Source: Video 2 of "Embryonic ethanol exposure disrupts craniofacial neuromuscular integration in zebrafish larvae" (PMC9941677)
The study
The authors expose zebrafish embryos to ethanol and examine the skeleton, muscles, tendons and motor nerves of the developing head, and how these tissues fit together.

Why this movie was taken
It is one of a pair (Movies 2 and 3) comparing early cranial nerve growth in untreated embryos and embryos given 1% ethanol from 6 hours post fertilization (hpf). The file has no descriptive caption; from the order it is probably the untreated embryo, but this is not certain. The embryo is sox10:Kaede;isl1:RFP, anaesthetised and mounted on its side at 28.5°C. Green should be sox10:Kaede, used in the paper to label the branchial cartilages; white should be isl1:RFP, which labels branchiomotor neurons. The nerves studied are the trigeminal and facial nerves, which extend towards the mandibular and hyoid arches. Single panel. Confocal stacks were taken every 12 min from 24 to 48 hpf; the file has 62 frames, so the time per movie frame is uncertain. No clock is printed; the scale bar length is not stated.

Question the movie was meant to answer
What routes do the cranial motor nerves take during this period, and does ethanol exposure change them?

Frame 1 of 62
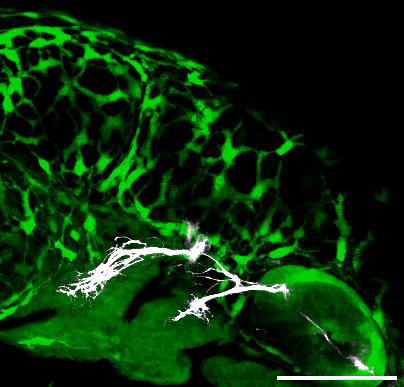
Two cell populations that must meet in the developing face are being filmed. Cranial neural crest, reported by sox10:Kaede, supplies the jaw and gill-arch cartilages. Branchiomotor neurons, reported by isl1:RFP, sit in the hindbrain and send axons out to the arches. The experiment asks which routes these axons take, and whether early ethanol diverts them; this is probably the untreated embryo.

The crest is arranged in two ways. Around the mesh-covered dome, probably the eye, and over the head it is a loose mesenchyme of star-shaped cells. Ventrally it is already packed into smooth lobes parted by dark clefts, probably the pharyngeal arches, the two largest being mandibular and hyoid; no cartilage rods are visible. The rounded, Kaede-rimmed structure is probably the otic vesicle. In other sox10 reporter lines both arches and ear epithelium are labelled by 24 hpf (PMC2601039).

The neurons already have bundled processes. From a bright hub, one trunk passes behind the eye and frays into a broad fan over the first arch, the course known for trigeminal motor axons (PMC4365483). Another, lying beside the otic vesicle, divides, one limb ending in a tuft over the second arch; it is probably facial. These names rest on position: overlap cannot show depth, isl1 also marks cranial sensory neurons, and one frame cannot show growth.

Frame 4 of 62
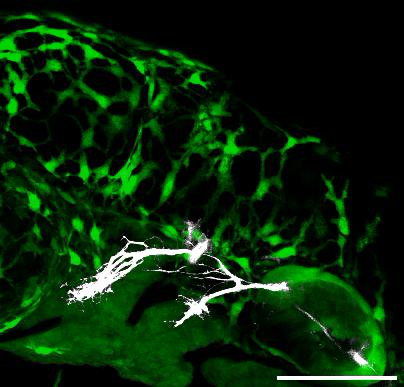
The axons are still exploring rather than extending as one front. The clearest growth comes from fine side processes of the divided trunk: over these frames one lengthens toward the fan as a thin, beaded-looking thread, with the biggest gain in the last step. Such slender leaders are probably single axons or long filopodia, able to lengthen quickly by actin and microtubule assembly at the tip. The broad fan makes no clear net advance. Its strands become denser while its terminal twigs change shape, as expected if extension and retraction balance; added or bundling axons could explain the thickening, though saturated signal makes this hard to judge.

The loose crest outside the arches remains a motile mesenchyme. A star-shaped cell at the tissue edge sends a process outward, and a neighbouring elongated cell's body moves along its own axis. No cartilage rods are visible in the smooth arch masses. The fan ends over the first arch and the tuft over the second, which fits trigeminal and facial identities, but overlap alone cannot show that the axons lie within the arch tissue.

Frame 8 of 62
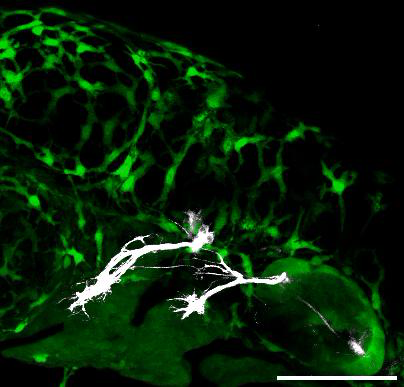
The axons are consolidating and sampling more than advancing. The slender thread from the divided trunk keeps lengthening and now reaches the fan's flank. It may have joined those axons, though overlap at different depths would look the same. In the fan, loose strands close into a thicker bundle, consistent with axons adhering to one another (fasciculation), while its tip reshapes with little net gain. The tuft withdraws its long leading spike and spreads several shorter ones, as growth cones often do when testing cues at a choice point. A new fine process also leaves the hub.

The crest cells change shape quickly. Two elongated cells, one beside the presumed otic vesicle, become star-shaped, as mesenchymal cells do when they reorient. A wedge-shaped cell stretches across the divided trunk. It could be a crest-derived glial precursor using the nerve, but it crosses the trunk rather than following it, so a mesenchymal cell at another depth is equally possible.

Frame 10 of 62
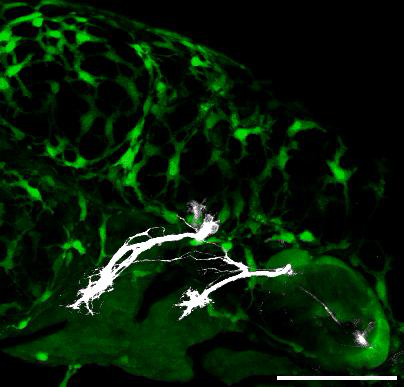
The two trunks are beginning to favour some contacts and directions over others. Relative to the fork of its trunk, the tuft pushes one lower process forward over both steps while its sideways spikes shorten. That fits a growth cone turning from broad sampling toward one heading, although such processes can still retract. The fan gains only a little length through thin terminal twigs.

The thread linking the trunks persists and now looks brighter and kinked, while some neighbouring side twigs thin. Probably this contact is being stabilised and other trial branches pruned, though depth overlap remains possible. The fine hub process also survives. Rounded outlines at the hub suggest neuronal cell bodies. They could be trigeminal motor neurons, whose cell bodies lie in hindbrain rhombomeres 2 and 3 (PMC8265374), or sensory ganglion cells.

Above the presumed otic vesicle, a star-shaped crest cell withdraws its arms, then two compact cells lie side by side. This could be a division, but a neighbouring cell moving in is equally possible.

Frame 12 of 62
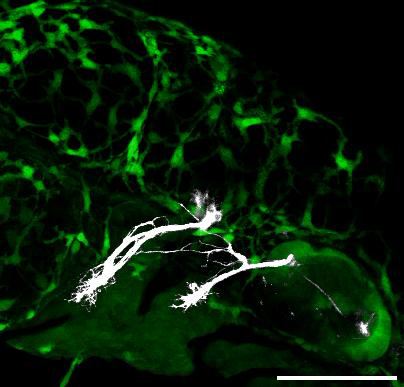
The growth cone ending the lower limb of the divided trunk is revising its heading. The lower process that I read as a favoured route at frame 10 was withdrawn in the first step, so that reading was premature. The tuft first compacts, then lengthens roughly in line with its trunk, gaining a little ground and leaving a curled side process behind. Such collapse and regrowth probably reflects actin-driven sampling of local cues. The fan again reshapes its fine twigs without clear advance.

The linking thread straightens and persists, as expected of an axon held under tension at both ends, which favours real contact over depth overlap. Fine twigs along it persist or reappear, weakening the pruning idea.

Crest cells at the dorsal edge reach toward each other and appear joined by a long process that lasts through both steps. The cell crossing the divided trunk rounds up beside it, and the compact pair above the presumed otic vesicle is lost as a pair, so division remains unproven.

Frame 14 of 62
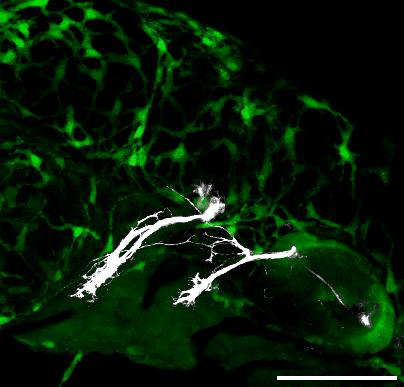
One axon is now clearly extending: the fine process from the hub lengthens at both steps, almost doubling while staying straight and unbranched. It runs close to an elongated Kaede-positive cell, which it may use as a substrate, though they could lie at different depths. Steady, directed growth like this fits a pioneer axon, motor or sensory, opening a separate route.

Between the trunks, the linking thread bows and kinks, so the tension I inferred at frame 12 was not sustained and its contact with the fan remains unproven. A side branch beside it brightens and ends in a small splayed foot, probably a new growth cone. The two main endings still gain little: the fan draws in lateral twigs and narrows, while the tuft's curled side process becomes spiky.

The crest remains mesenchymal. One flattened cell becomes star-shaped, probably reorienting, while the long link between the dorsal-edge cells persists.

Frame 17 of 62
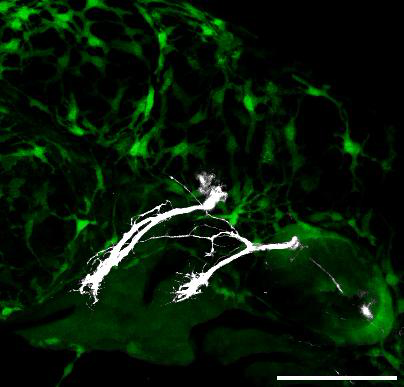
The axons between the two trunks are being consolidated into fewer, stronger paths, while new extension pauses. The linking thread straightens again and now meets the splay-footed side branch at a thickened, three-way node, where loose twigs lay before. The thread probably bundles with that branch, although overlap at different depths is still possible. The foot itself persists and reshapes without advancing far.

The hub process fluctuates in length and ends no longer than it began, with a small bright swelling at its tip. The steady growth I described at frame 14 has therefore stalled, perhaps while its growth cone samples local cues. In the fan, forward spikes shorten as another lengthens ventrally, possibly a change of heading; the tuft compacts, then splays its filopodia again.

Beside the divided trunk's upper limb, a flattened Kaede-positive cell becomes strongly branched, spreading many arms. It may be a glial precursor contacting axons or mesenchyme exploring its surroundings; Kaede alone cannot distinguish these. The crest shows no cartilage condensation.

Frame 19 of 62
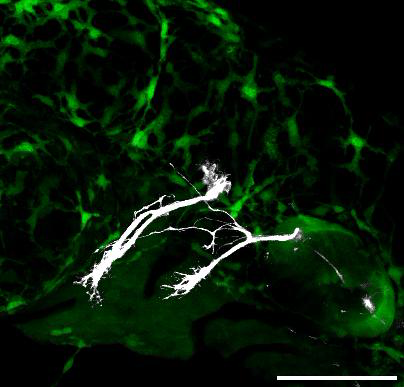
The growth cone at the end of the divided trunk's lower limb has started to advance again. Measured from the fork, its tip moves forward at both steps, more at the second, and the trunk lengthens behind it while filopodia stay splayed along its sides. After the collapse and regrowth seen earlier, this fits microtubules and membrane following a heading its filopodia have sampled, though the heading could still be lost. The fan gains little, but its end separates into two clusters of twigs, perhaps the beginning of a branch.

The upper limb's thin strand to the base of the hub trunk becomes thicker and more continuous, probably through added or bundling axons, though a shift in focal depth could contribute. The linking thread bows again and carries a bright bead, and the splayed foot forks without advancing far. The hub process stays stalled.

The branched Kaede-positive cell beside the upper limb pulls in most of its arms and keeps two long ones pointing away from the nerve. That suits a polarising mesenchymal cell better than a glial precursor wrapping axons, but does not exclude the latter.

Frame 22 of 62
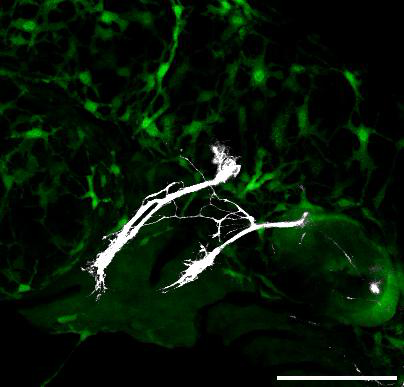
The main trunks are moving from broad sampling to narrower, directed growth. Measured from the fork, the lower limb's growth cone body edges forward only slightly, but its tip gains about one-seventh of the scale bar. Its splayed filopodia give way to a single tapering leader that passes level with the ventral end of the cleft between the first two arches, as expected when one heading is reinforced. A new side sprout on its dorsal flank persists and forks. In the fan, the ventral twig cluster draws into a straight bundle and gains a little ground while the lateral cluster holds position, so unequal growth, not just reshaping, now supports the branch idea.

Between the trunks, fine cross-links form a mesh: arched twigs now meet the linking thread, and a new strand spans from it to the hub trunk, though depth overlap remains possible. The upper strand looks thinner near the hub, so the thickening I reported at frame 19 did not hold there. The hub process remains stalled.

The branched Kaede-positive cell beside the upper limb shifts its body away from the nerve, mostly in the last step, supporting migrating mesenchyme over axon-wrapping glia.

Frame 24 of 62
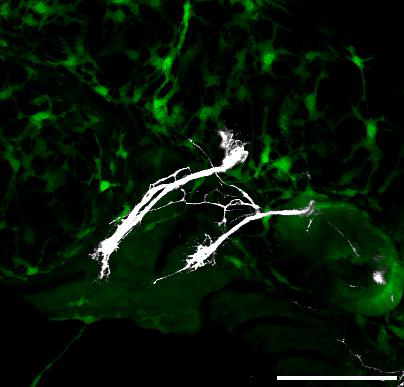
The growth cone of the lower limb is now led by one slender process while its body stays behind, probably a pioneer axon or long filopodium extending ahead. Measured from the fork, the leader gains ground mostly in the first step and ends in a small knob. The broader growth cone behind it barely advances and again bristles with short filopodia, so sampling continues despite the favoured heading.

Between the trunks, contacts are being selected. The strand I reported at frame 22 from the linking thread to the hub trunk draws back into a short hooked stub, so that contact did not hold. The thread and node persist. The fan's ventral bundle and the hub process make no net gain.

The branched Kaede-positive cell beside the upper limb begins to resolve into two bodies in the first step, and by the second a slender cell and a compact one are clearly separate. Division is possible, as is separation of overlapping neighbours.

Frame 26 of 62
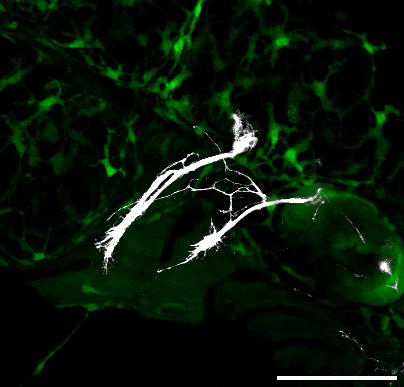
The axons are building on paths already laid down, and the clearest change is in the mesh between the trunks. Over both steps, an arched twig on the linking thread rejoins the fine strand above it, closing again a small polygon that had been open at frame 24. The splay-footed side branch also lengthens until it appears to touch the divided trunk's lower limb. These loops probably form when exploring axons meet and adhere, though depth overlap could mimic contact.

In the lower limb, the slender leader barely gains ground. The growth cone behind it narrows and tapers into the leader's thickening base, perhaps as microtubules and following axons enter that path. In the fan, the gap between the two twig clusters partly closes, weakening the branch idea. A fine process lengthens from its lateral flank, roughly in line with the linking thread, so that axon may cross the fan rather than end there.

The hub process remains stalled. A compact Kaede-positive cell beside the fan extends a long arm within one step, as motile mesenchyme does.

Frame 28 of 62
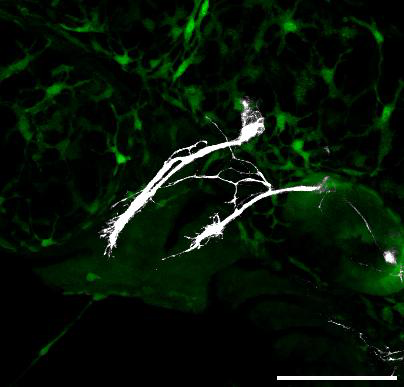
The axons are tidying their contacts rather than advancing. On the side of the node nearer the divided trunk, loose parallel strands merge into one thicker strand, probably by adhering and zippering together. The small arched twig nearer the fan shrinks over both steps and disappears, leaving a smoother linking thread, so not every trial contact is kept. The splay-footed branch stays against the lower limb, which favours a stable contact.

The lower limb's dorsal sprout shortens and then bends into a loop, as a filopodium does when its tip folds back or meets another. Measured from the fork, the leader makes no lasting gain, and the fan and its lateral process also hold position.

The hub process is still stalled, but its base now lines up with the upper strand across the hub trunk. It could be an axon from the divided trunk crossing over, so its origin at the hub, assumed earlier, is uncertain.

Ventral to the presumed otic vesicle, other isl1:RFP axons lie over a posterior arch and their tip moves forward along it, mostly in the last step. From their position they probably belong to the vagus.

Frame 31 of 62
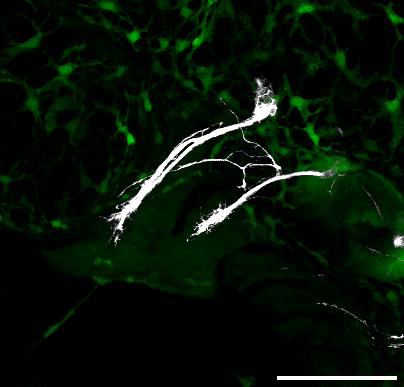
The lower limb's growth cone gives up its thin leader but keeps its heading. Measured from the fork, the leader withdraws almost entirely in the first step; the body behind it ends slightly farther forward, broad and bristling with filopodia. The leader was therefore probably a trial protrusion rather than a committed pioneer axon, and some of its material may have been drawn back into the growth cone.

The looped dorsal sprout unfolds and briefly reaches the splayed foot, then shrinks to short spikes. By the end the foot also stands clear of the limb, so the stable contact I favoured at frame 28 did not hold. Near the fork, the linking thread and upper strand come to share a short stalk, probably by zippering together. The fan's twigs reshape with little clear advance, and the hub process remains stalled. Behind them, the axons over the posterior arch keep extending forward along it, by about one-eighth of the scale bar, so different nerves are advancing at different times.

Within the first arch, beyond the fan's tip, a Kaede-positive cell rounds up, then is replaced by two adjacent spots, a sequence suggesting division.

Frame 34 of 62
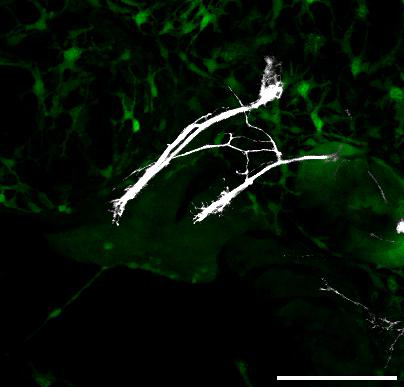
The side branch between the trunks regains its contact with the divided trunk's lower limb. In the first step it lengthens across the gap. The bridge then persists and is thicker by the end, meeting the limb at a small swelling, while part of the old foot remains as a hooked spike. The gap I reported at frame 31 was therefore temporary; probably this is repeated touching and adhesion, though depth overlap is not excluded. A short new spur also grows from the corner of the arched twig, so the mesh keeps sprouting.

Neither main ending advances relative to its trunk. The lower limb still bristles with filopodia, and the fan draws in its lateral twigs and narrows. The hub process stays stalled.

The axons over the posterior arch stop advancing and their tip forks, as a growth cone does when it pauses to sample. Behind them a branch becomes distinct running ventrally, through growth or a focal shift.

In the first arch, the two adjacent Kaede-positive spots are now one, weakening the division I suggested.

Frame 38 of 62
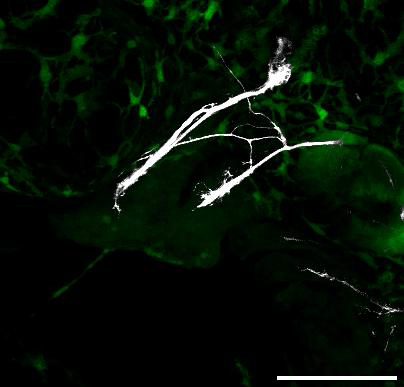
The long-stalled hub process has resumed growth and about doubles in length, in two bursts separated by a pause, while staying thin, straight and unbranched. Such stop-and-go extension fits one axon whose growth cone finds a permissive substrate, then stops to sample. It heads dorsally, away from the arches where the main trunks end, so it is probably sensory rather than branchiomotor. Its base still lines up with the upper strand across the trunk, keeping a crossing axon possible.

The ventral axon group also resumes its advance along the posterior arch, its forked tip giving way to one tapering leader that points forward. The fan narrows to a slender ventral process with a small foot, without clear net gain.

The mesh keeps being edited: the spur on the arched twig withdraws, while the side branch leaves the lower limb briefly and touches it again, so the contact I called persistent at frame 34 was not yet secure. The lower limb makes little headway, but its dorsal sprout regrows and branches.

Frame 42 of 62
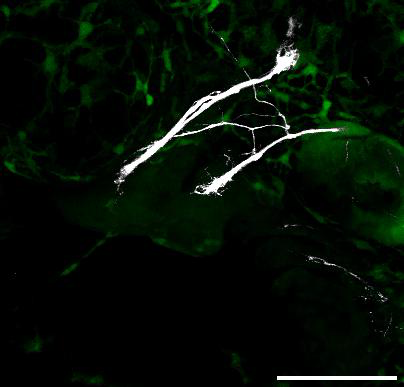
The axons are trading one contact for another within the mesh while the main endings barely advance. The arched twig detaches from the linking thread and fades, so the loop that closed around frame 26 has opened. The side branch, by contrast, appears to draw its old foot against the lower limb, probably adhering more firmly. An elongated Kaede-positive cell stays across the thread's peak throughout, and a short spur appears on the thread beside it. The cell could be a crest-derived glial precursor or mesenchyme that the axon uses as a support, although they may lie at different depths.

The dorsally directed hub process gains a little more, mainly in the first step, then pauses and looks beaded. A fine new twig sprouts from the hub trunk beside the upper strand.

Measured from the fork, the lower limb gains only slightly as its filopodia curl into loops, probably still sampling. The fan's slender ventral process breaks up and dims, and the ventral axon group stops advancing. Withdrawal or loss of focus could explain either dimming.

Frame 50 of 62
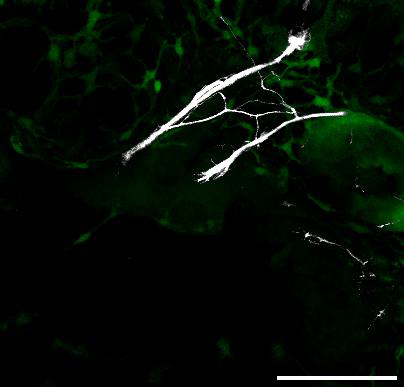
The axons build a new bridge between the trunks. A spur rises from the linking thread's peak, lengthens over several frames, curves toward the hub trunk and appears to meet it by frame 49; by frame 50 it is clearly thicker. This suggests a side branch extending, touching the trunk's axons and then being stabilised or joined by others, though depth overlap is still possible. The spur rises along the flank of the Kaede-positive cell at the peak. That cell's body still lies there as the bridge thickens, although its arm on the ventral side of the thread parts from it. It may be serving as a support, whether glial precursor or mesenchyme; Kaede alone cannot decide.

The arched twig regrows and again appears to reach the thread, so the loop opening at frame 42 was temporary. The side branch stays against the lower limb as its old foot shrinks, favouring firmer adhesion.

Measured from the fork, the lower limb gains slightly: its looped filopodia give way to forward-pointing ones, probably renewed polarisation. The fan's tip narrows without gaining length from the hub, and the dorsal process pauses.

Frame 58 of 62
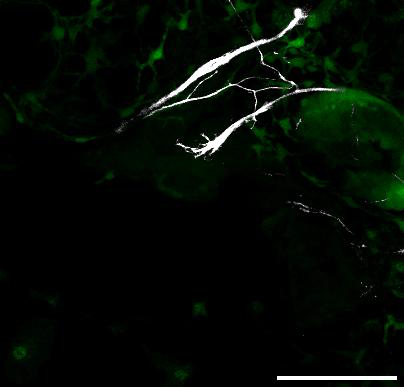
The lower limb's growth cone advances and begins to fork. Measured from the fork of the trunk, it gains steadily from about frame 50, first behind a single tapering leader; from about frame 55 its filopodia resolve into a longer forward branch, bending toward the first arch, and a shorter ventral one. Two headings are probably being tested, so either could become a nerve branch or be withdrawn.

The bridge that thickened by frame 50 proves temporary. It thins, forms a loop with a fine strand rooted nearer the fan, then loses its attachment to the thread's peak. What remains is a branch ending beside the hub trunk, so the stabilisation I suggested was premature. The arched twig stays joined and thickens, while a small process appears across the lower limb from the side branch, perhaps an axon crossing it.

The fan's tip dims without clear gain. The ventral axons become dotted toward their origin while the distal stretch over the posterior arch persists. Withdrawal or a focal shift could explain either.

Ventral to the first arch, a Kaede-positive cell moves its body along its own process toward the arch edge, as migrating mesenchyme does.

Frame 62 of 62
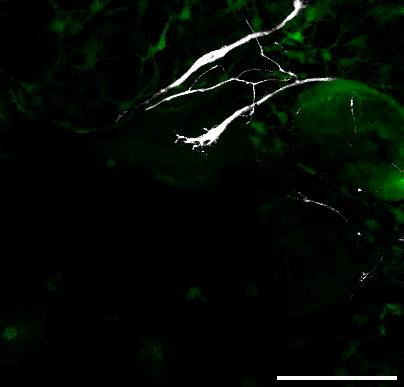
The lower limb's growth cone pauses at its fork and fills in rather than choosing between headings. Measured from the fork of the trunk, both branches roughly hold their positions. The dorsal spikes shorten and the space between the branches partly closes, so the end is a broad, stubby cone with short filopodia, probably because membrane spreads between them.

In the mesh, the free branch beside the hub trunk bends its tip back toward the linking thread, forming a fine hook in the last frames, perhaps a growth cone turning after losing its contact. The arched twig still spans its gap but thins, so the thickening I reported at frame 58 did not last. The small process across the lower limb persists as hooked prongs, favouring a real branch.

The fan's distal strand thins further, through withdrawal or depth. The crest shows no cartilage rods. The lower limb still ends over the hyoid arch near its border with the mandibular arch, as a facial nerve should, but position alone does not prove motor identity. Any ethanol effect needs the paired movie and more embryos.

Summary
Growth cones extend and withdraw filopodia, and few trial paths are kept. If the file spans 24–48 hpf, each frame is about 24 min; at 12 min per frame, it covers about 12 h. At frame 1, isl1:RFP axons already form a fanned trunk from a bright hub, ending over the first pharyngeal arch, and a divided trunk beside the presumed otic vesicle, ending over the second. The sox10:Kaede crest is packed in the arches and loose elsewhere. The fan narrows into one bundle, probably by fasciculation. The divided trunk's lower limb advances mostly in frames 8–22 and again in 50–58. Its slender leader (frames 22–28) withdraws at 29, but the growth cone keeps its heading and is forked and broad by 58–62. A dorsally directed process grows in bursts (7–14, 34–40), and axons over a posterior arch advance in bursts between frames 24 and 40. Between the trunks, axons build a mesh whose bridges and loops repeatedly form and break, while the linking thread persists and thickens. Loose crest cells change shape and migrate; no cartilage rods appear. Steadily dimming Kaede signal and tissue leaving view limit late comparisons.

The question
This movie answers the route question partly. Two main paths persist, shown by frames 1, 14, 24, 38 and 62: the fanned trunk runs behind the eye to the mandibular arch, and the lower limb runs from a fork beside the otic vesicle onto the hyoid arch. These are the positions expected of the trigeminal and facial motor nerves, whose axons come from rhombomeres 2–3 and exit from rhombomere 4 respectively (PMC8265374). Overlap in these images cannot prove entry into the arch, and some axons may be sensory. Finer routes are revised, especially at frames 24, 31, 42 and 58. The paired Movie 3 shows the same plan: two trunks over the first two arches, a mesh between them and a thin dorsal process. Neither file is labelled with its treatment and each shows one embryo, so no ethanol effect can be read from them.

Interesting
The fanned trunk lengthens although its tip gains little in individual steps. From frames 14 to 38, the distance from hub to the thread's apparent junction grows from about 0.6 to 1.0 scale bars, while the part beyond it stays near 0.65. Over the film the arches also shift ventrally relative to the fork. Tissue growth may stretch the axons, though a sliding junction or tilting could contribute. Moderately sure; track photoconverted or single-axon marks in 3D.

A linking thread between the trunks persists and looks much stronger at frame 62 than at 14. It could be a nerve anastomosis carrying crossing axons, and the similar mesh in Movie 3 suggests it is a regular feature. By frame 62 its far end runs beside the fanned trunk without clearly joining, so I am sure of persistence but not contact. Single-axon labelling and 3D tracing would test this.

The lower limb loses its leader yet keeps its heading until it bends toward the first arch from about frame 53, suggesting that guidance acts on the whole growth cone rather than one committed pioneer. Moderately sure of the sequence, unsure of the mechanism. Laser ablation of the leader, with faster imaging of actin and microtubules, would test it.

